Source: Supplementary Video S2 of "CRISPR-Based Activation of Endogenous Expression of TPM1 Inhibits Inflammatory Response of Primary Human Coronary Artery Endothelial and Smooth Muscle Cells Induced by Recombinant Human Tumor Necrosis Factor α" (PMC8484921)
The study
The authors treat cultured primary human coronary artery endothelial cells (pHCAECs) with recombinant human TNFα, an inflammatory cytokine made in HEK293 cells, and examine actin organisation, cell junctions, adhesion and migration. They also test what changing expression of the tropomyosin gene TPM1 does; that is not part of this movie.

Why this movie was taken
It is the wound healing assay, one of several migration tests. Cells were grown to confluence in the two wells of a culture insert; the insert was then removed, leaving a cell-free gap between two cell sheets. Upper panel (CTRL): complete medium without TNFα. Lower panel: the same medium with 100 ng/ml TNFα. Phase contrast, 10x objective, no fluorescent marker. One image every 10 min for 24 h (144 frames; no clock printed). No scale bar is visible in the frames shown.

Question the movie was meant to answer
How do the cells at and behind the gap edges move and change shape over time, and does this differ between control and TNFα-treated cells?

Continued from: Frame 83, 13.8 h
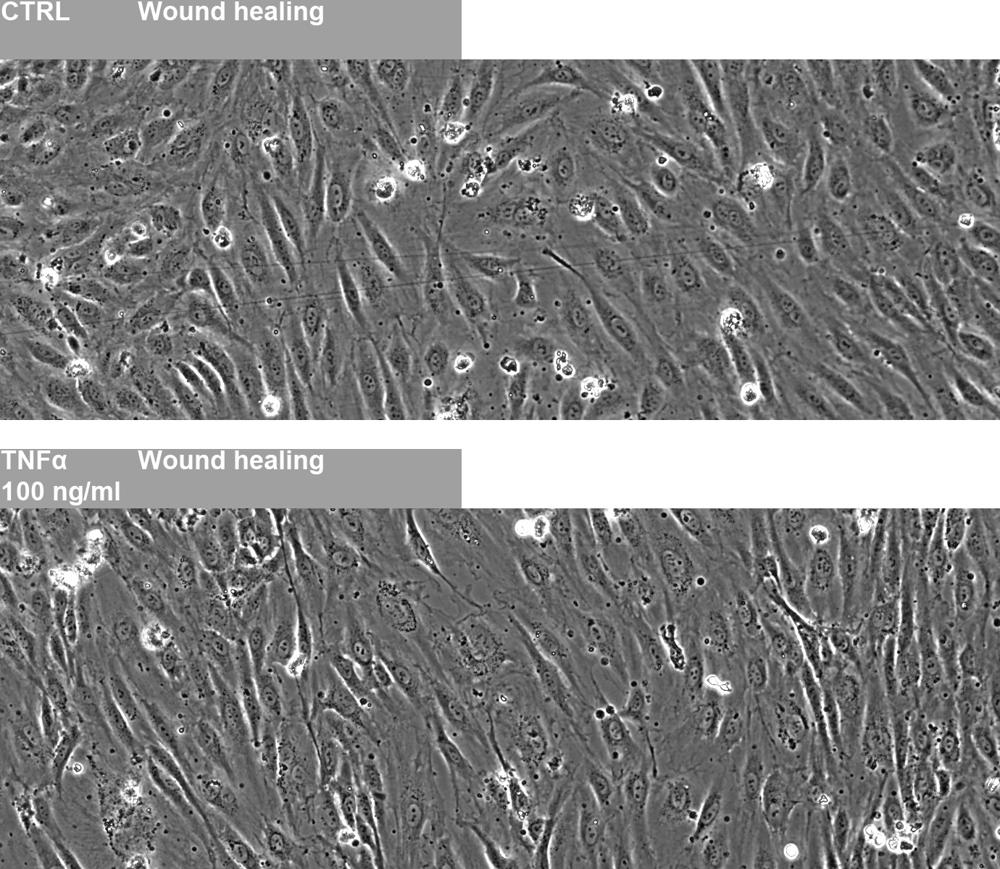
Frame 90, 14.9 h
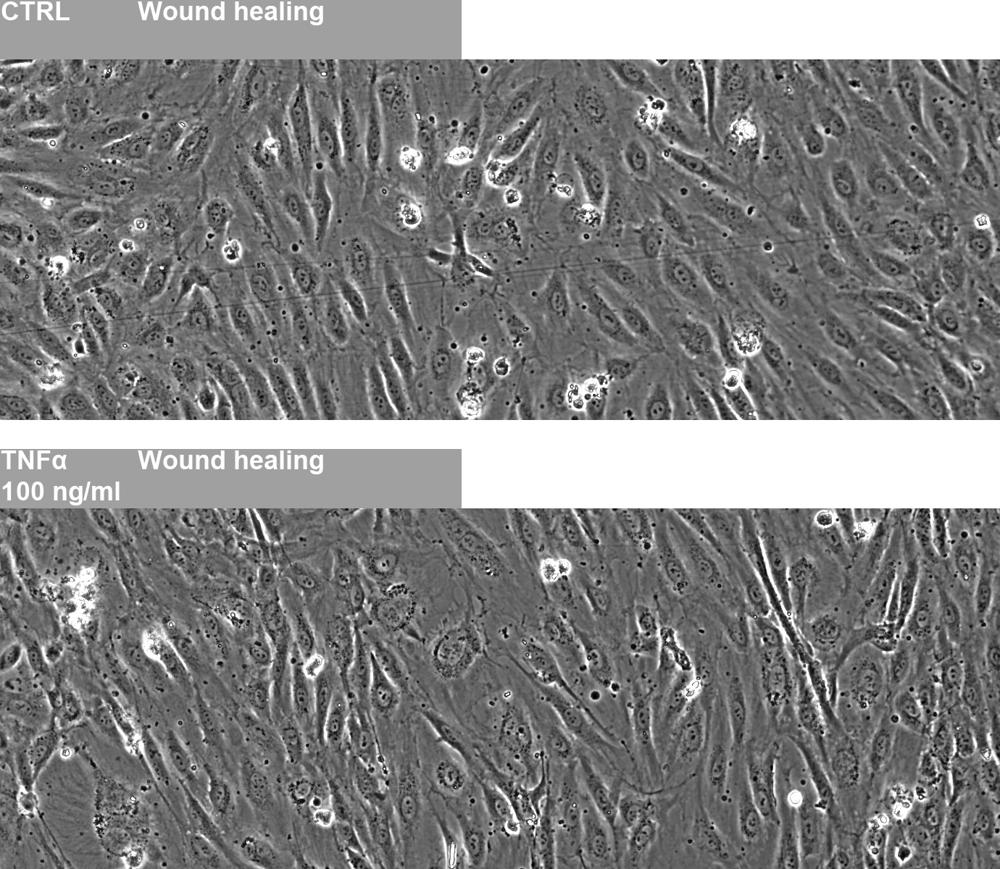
The closed sheets are still adjusting, with some cells flattening while others contract. At the control seam, a large cell pulls in its long, dark process by about 14.4 h and becomes oval, while most neighbours stay flat. Nearby, a spindle turns, then narrows and becomes thick and phase-bright at its edges by 14.4 h. By 14.9 h it holds several dark arms in different directions. Surrounding lamellae have probably left it little substrate, so it may lie on top of them, testing several directions without settling on a front. Early extrusion or dying retraction is possible, and a small pointed neighbour may overlap it.

In TNFα, cell size and shape look more mixed. A granular giant cell on the left now has a broad, thin lamella with faint radial striations, perhaps actin bundles or membrane folds under tension; it may have spread or been uncovered. On the right, flat cells sit among long spindles, so the dense files are not uniform. TNFα could promote such contrasts through contractility, but this interval cannot separate that from local crowding.

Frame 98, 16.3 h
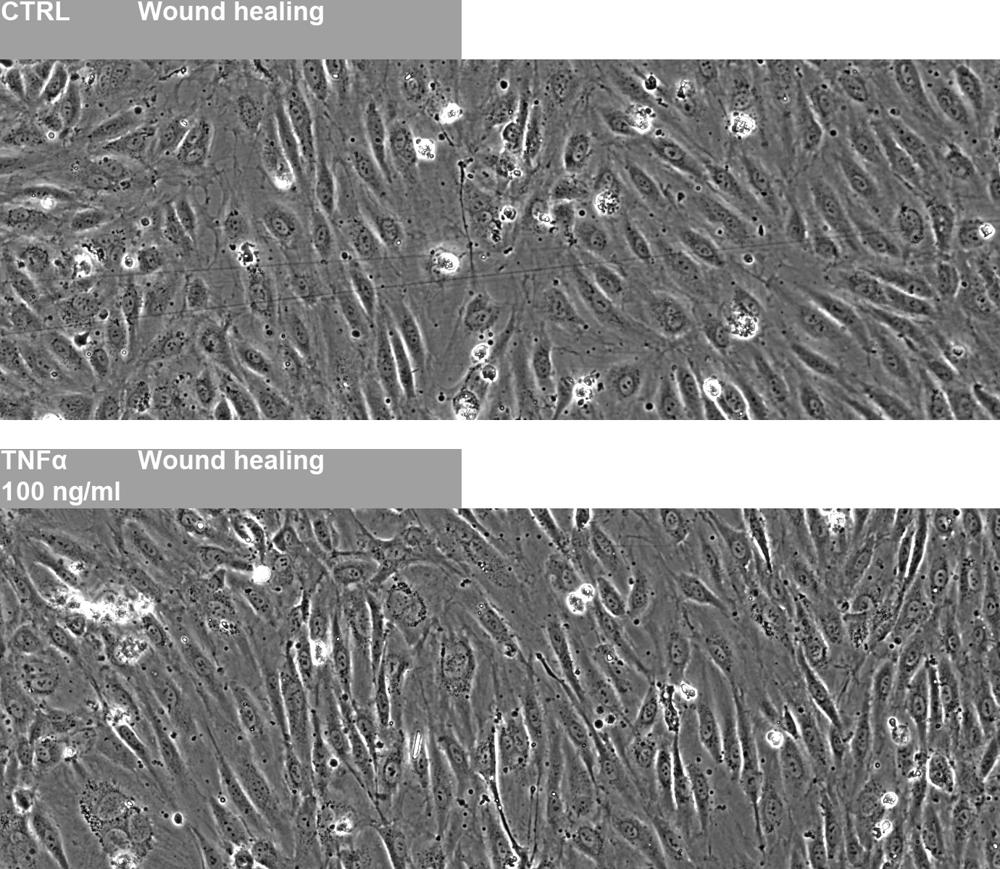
The closed sheets are still shuffling neighbours, and the TNFα sheet is becoming more uniformly drawn out. Around the former TNFα gap and to its right, more cells narrow into spindles lying roughly along the gap, probably because each is guided by the flanks of its neighbours. The two large granular cells that were travelling there have nearly stopped, as crowding would predict. The long, tight bundle on the right loosens, so the dense files are temporary.

In control, the many-armed cell gathers into a small bright triangle by 15.4 h, then loses its bright body and leaves a long thin strand. It has probably moved down and flattened into the sheet, making extrusion less likely, though the body cannot be followed with certainty. A pair of control cells left of the seam also becomes slender, so narrowing is not specific to TNFα.

In the upper left TNFα sheet, a bright rounded cell appears by 15.4 h and stays small and smooth; without a visible division, detachment or death seems likelier than mitosis.

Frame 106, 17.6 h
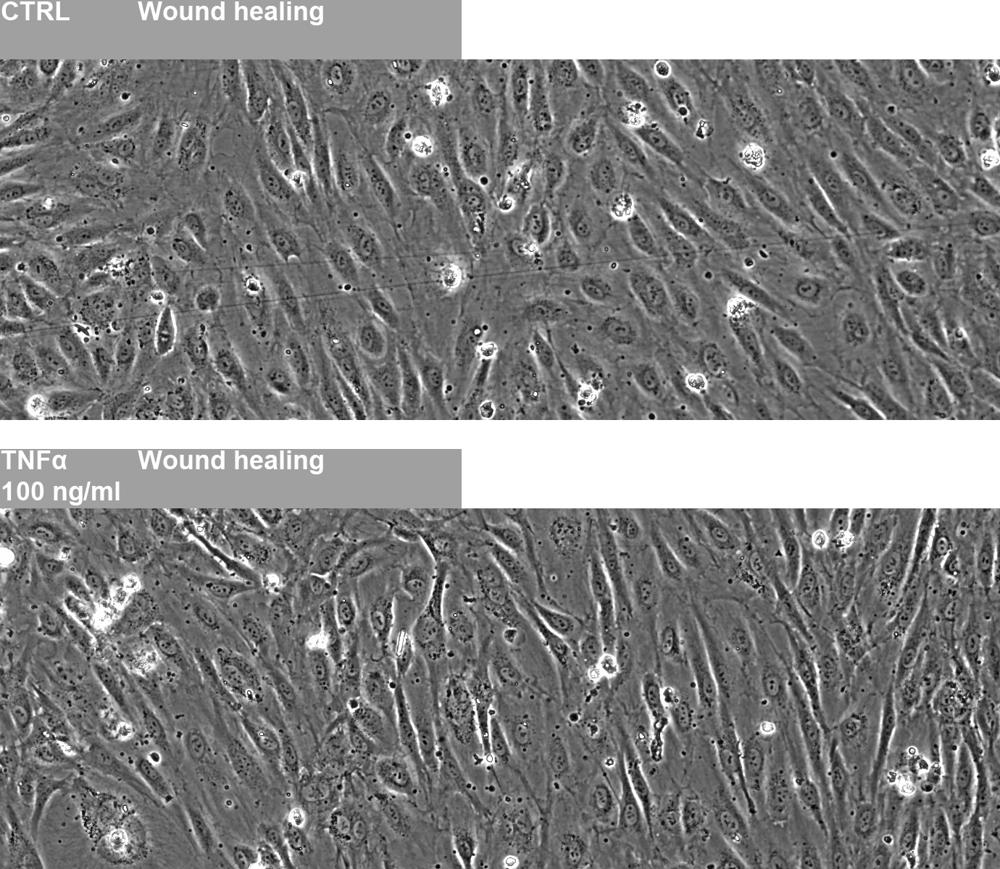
The closed sheets keep exchanging neighbours, and the TNFα cells' elongation turns out to be reversible locally. The tight group of spindles left of the former TNFα gap breaks up, with broader cells and oval nuclei between the remaining narrow ones by 17.6 h, while longer spindles appear farther right. So I overstated the sheet's trend toward uniform elongation. One very long cell at the seam loses its dark tail by about 17.1 h, probably as rear adhesions release and actomyosin pulls it in.

The smooth rounded TNFα cell becomes rough and smaller from about 17.0 h without yielding daughters, strengthening the case for death. A paired bright body drifts along the alignment axis and the left debris clump compacts and turns, probably transported by cells beneath.

Control cells at the seam stay mostly flat and oval, and the many-armed cell's leftover strand is gone, consistent with retraction. Two compact cells stand out on the left by 17.6 h; contraction or early mitosis is possible.

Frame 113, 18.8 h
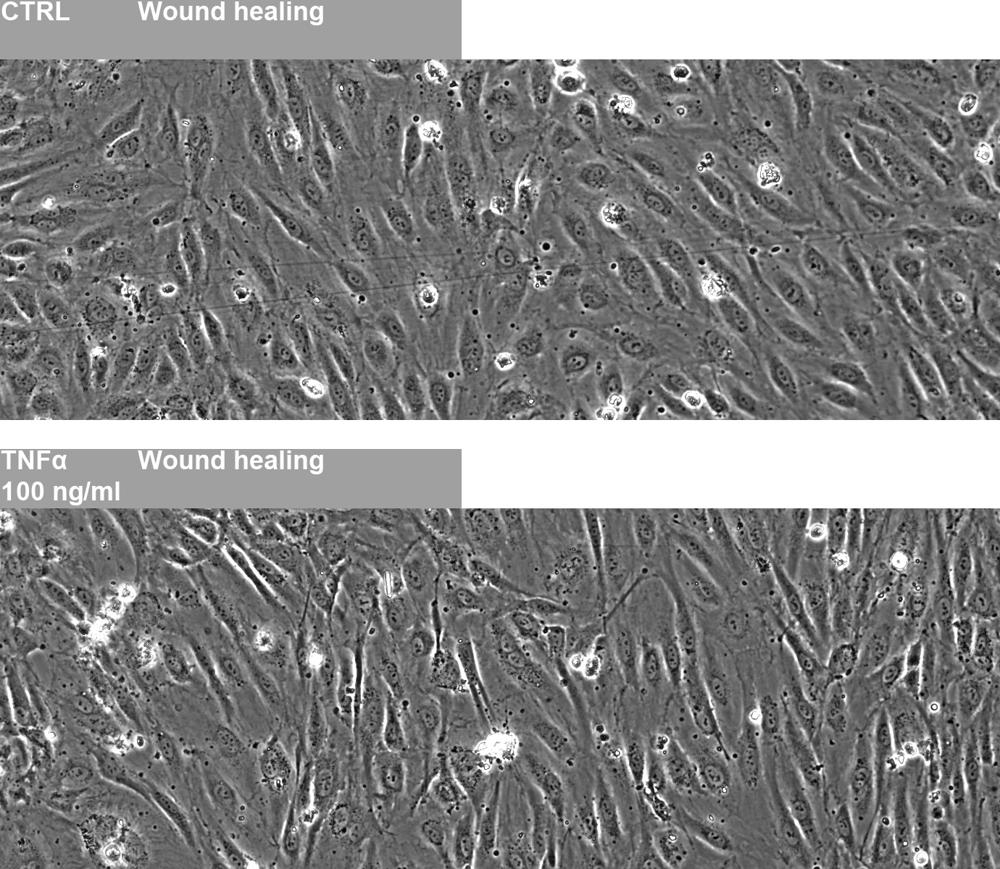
Division now shows in both closed sheets, and probable death in TNFα. In control, one of the two compact cells is a bright-edged spindle at 17.6 h, two tapered bodies at 17.8 h and a flat pair by 18.0 h, so it was in mitosis and divided without becoming round. A second control cell, in the upper right sheet, draws in to a large bright-edged oval at 18.1 h, is two bodies at 18.3 h and has flattened by 18.5 h. In TNFα, a cell on the right is a barred, bright-edged oval at 18.5 h, a stacked pair at 18.6 h and two narrow cells at 18.8 h, the first clear division in this sheet. Chromosomes are unlabelled throughout, but the repeated sequence of oval, pair and flat daughters makes mitosis the best reading.

At the TNFα seam, a smooth, bright oval at 18.5 h erupts into a blebbed mass by 18.8 h, with no daughters. Apoptosis fits, with contractile actomyosin driving the blebs; one event cannot be pinned on TNFα. Beside it, a cell moves along the seam while its tail thins to a dark strand, probably still anchored at its rear. Another spindle swings across the prevailing axis, so alignment remains changeable.

Most control cells stay flat. A rounded bright body that comes into view low in the control field at about 18.3 h drifts in already rounded, so it is probably a detached or dead cell and not one rounding in place.

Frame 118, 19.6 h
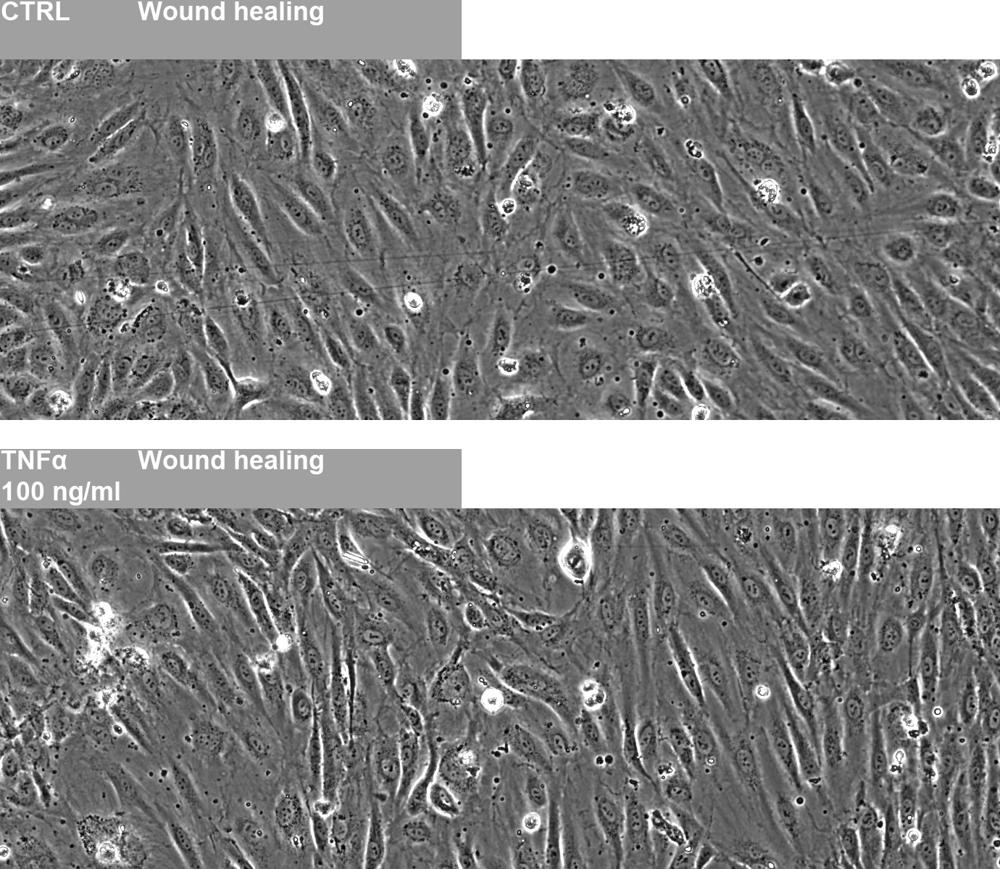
Both closed sheets continue to turn over cells. In control, a cell right of the seam becomes a bright-edged oval at 19.3 h, rounds further with a bar across it at 19.5 h, and by 19.6 h is two bodies beside a thin dark strand. Mitosis fits best, the bar probably being aligned chromosomes and the strand a retraction fibre or a neighbour's process.

In TNFα, a flat, granular cell above the seam rounds abruptly between 19.1 and 19.3 h, then becomes a smooth oval with a dark central bar. This is probably mitotic rounding, driven by cortical actomyosin, with aligned chromosomes; no daughters are visible yet. The blebbed cell below instead collapses into a small, smooth, bright sphere by 19.3 h, strengthening the case for apoptosis. A spindle that reached it at 19.0 h then withdraws its dark tail, and neighbours flatten nearby without leaving an obvious hole. Their spreading probably preserves coverage, although junctional sealing cannot be seen.

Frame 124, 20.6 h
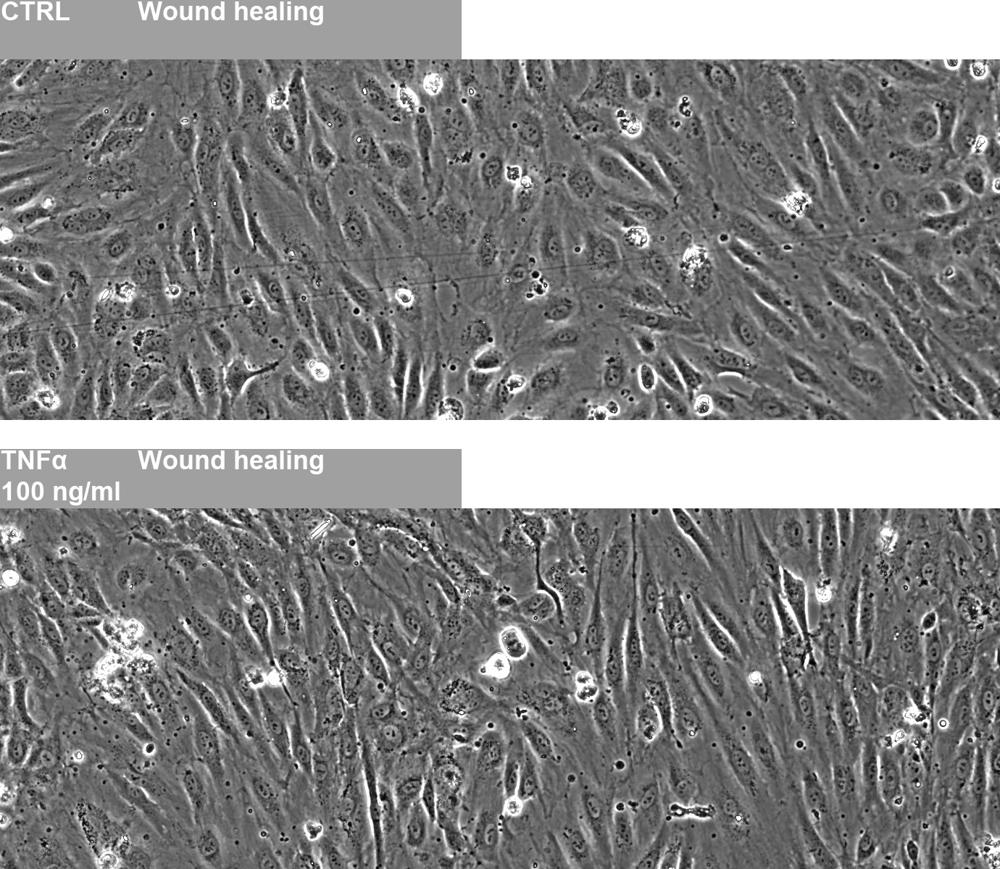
The control sheet now shows a cluster of divisions, more in this hour than in any earlier stretch. Near the lower seam, a control cell is a bright-edged oval by 20.1 h, shows a dark crosswise bar at 20.3 h, becomes two stacked bodies at 20.5 h and begins flattening as a pair by 20.6 h. That sequence fits metaphase, cleavage by an actomyosin ring and daughters regaining adhesion. Another control cell left of the seam rounds by about 20.0 h and pairs at 20.1 h. Two more toward the right split at 20.3 h, one of them a lens-shaped cell that gains a partition between its two halves without first becoming round. Fresh medium and release from crowding about 20 h earlier could have brought many cells into the cycle together, though this is a guess, and earlier divisions show that they are only partly in step.

In TNFα, two neighbouring cells divide in turn. The cell with the central bar splits into two bodies at 19.8 h, while the cell touching it pulls in to an angular shape, shows its own bar at 20.0 h and splits at 20.1 h; all have flattened by 20.3 h. Beside the bright, probably dead sphere, another TNFα cell rounds abruptly by 20.5 h. Fewer divisions are obvious here than in control, but one interval cannot establish slower proliferation. The TNFα spindles remain aligned.

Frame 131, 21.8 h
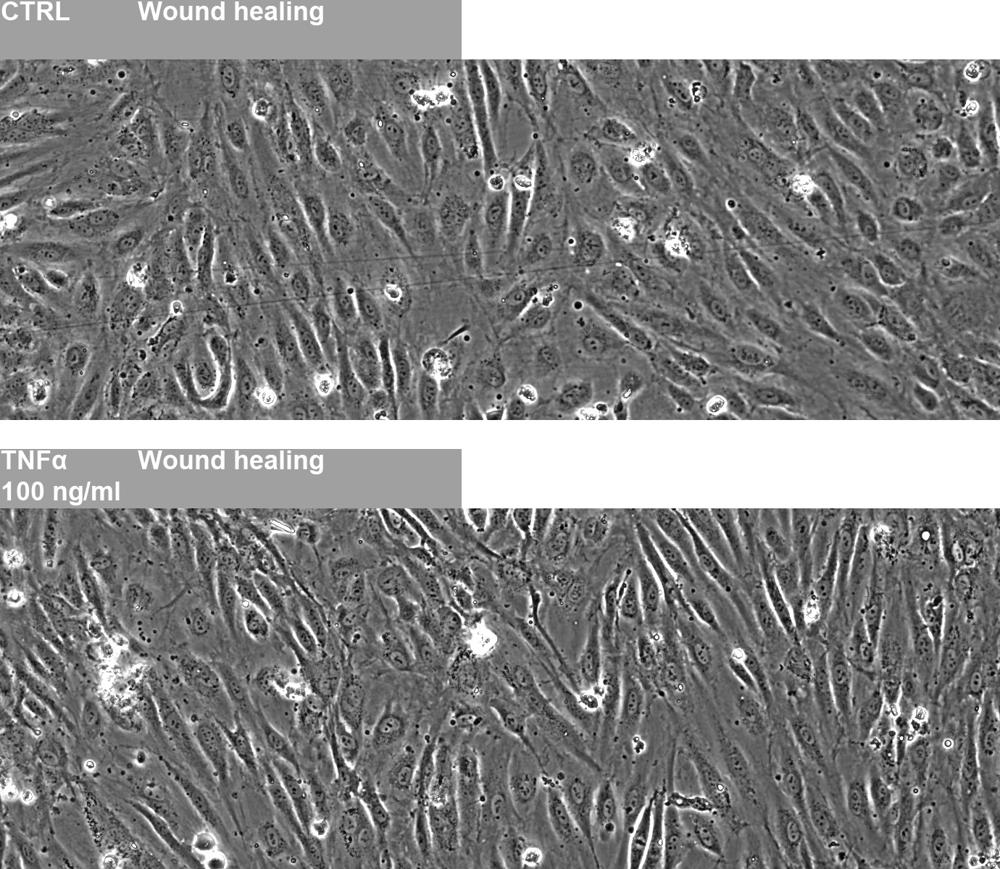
Both sheets are still adding cells, and TNFα now shows several divisions of its own, so the shortage an hour ago was partly a matter of timing. The TNFα cell beside the bright, probably dead sphere splits into two bodies by 20.8 h, and both have largely flattened by 21.1 h. Farther right, an elongated cell pulls in to a barred oval at 20.8 h and splits at 21.0 h, and another rounds at 21.0 h, pairs at 21.1 h and is flat by 21.5 h. These quick returns suggest daughters rebuild adhesions within about half an hour. A further cell, above the sphere, is a barred oval at 21.5 h, shows two separated dark bars at about 21.7 h, as in anaphase, and has flattened by 21.8 h, so it probably divided too. The sphere itself looks larger and rougher by then, perhaps from added debris.

In control, the earlier pair low at the seam becomes two flat neighbours. A cell above rounds by 21.3-21.5 h, shows an oblique band, and separates into two bodies at about 21.7 h that flatten at once, again fitting mitosis. Other control cells narrow into spindles at the upper seam, and one curls around a neighbour, so strong elongation and bending do not require TNFα.

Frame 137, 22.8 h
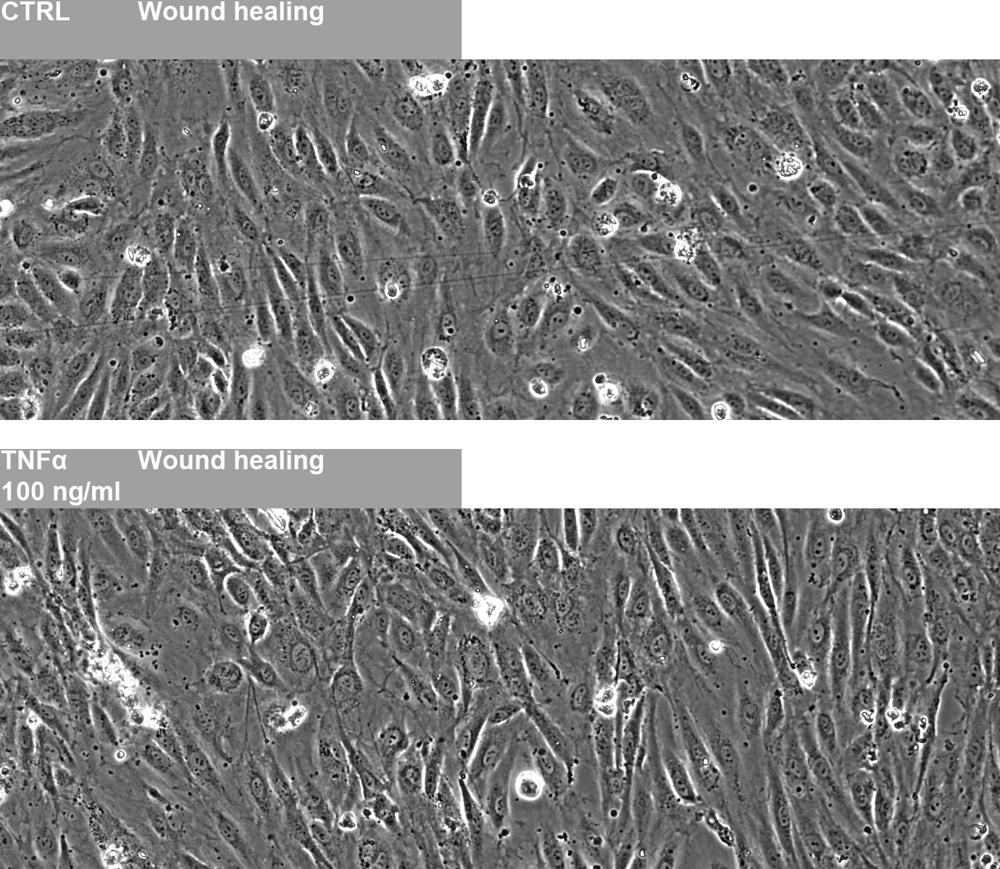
Both closed sheets are still dividing, and crowding seems to affect the shape cells hold as they do so. In control, the cell enclosed by the curled neighbour pulls in to a bright-edged oval by 22.3 h, splits into two bodies by 22.5 h and is flattening by 22.8 h. The curled cell stays beside it as a dark, narrow body, so its bending was accommodation to a neighbour and not a prelude to its own mitosis. Another control cell, far right, pairs at 22.7 h.

In TNFα, a bent cell above the seam thickens into a curved sausage at 22.5 h and appears divided by 22.7 h. Its neighbours or retained adhesions may have prevented full rounding. Lower at the seam, a narrow cell becomes a stacked pair by 22.2 h, while another rounds abruptly at 22.8 h, probably entering mitosis. The left debris stretches into a streak, likely dragged by cells beneath. Division thus continues under TNFα, but relative rates need counts.

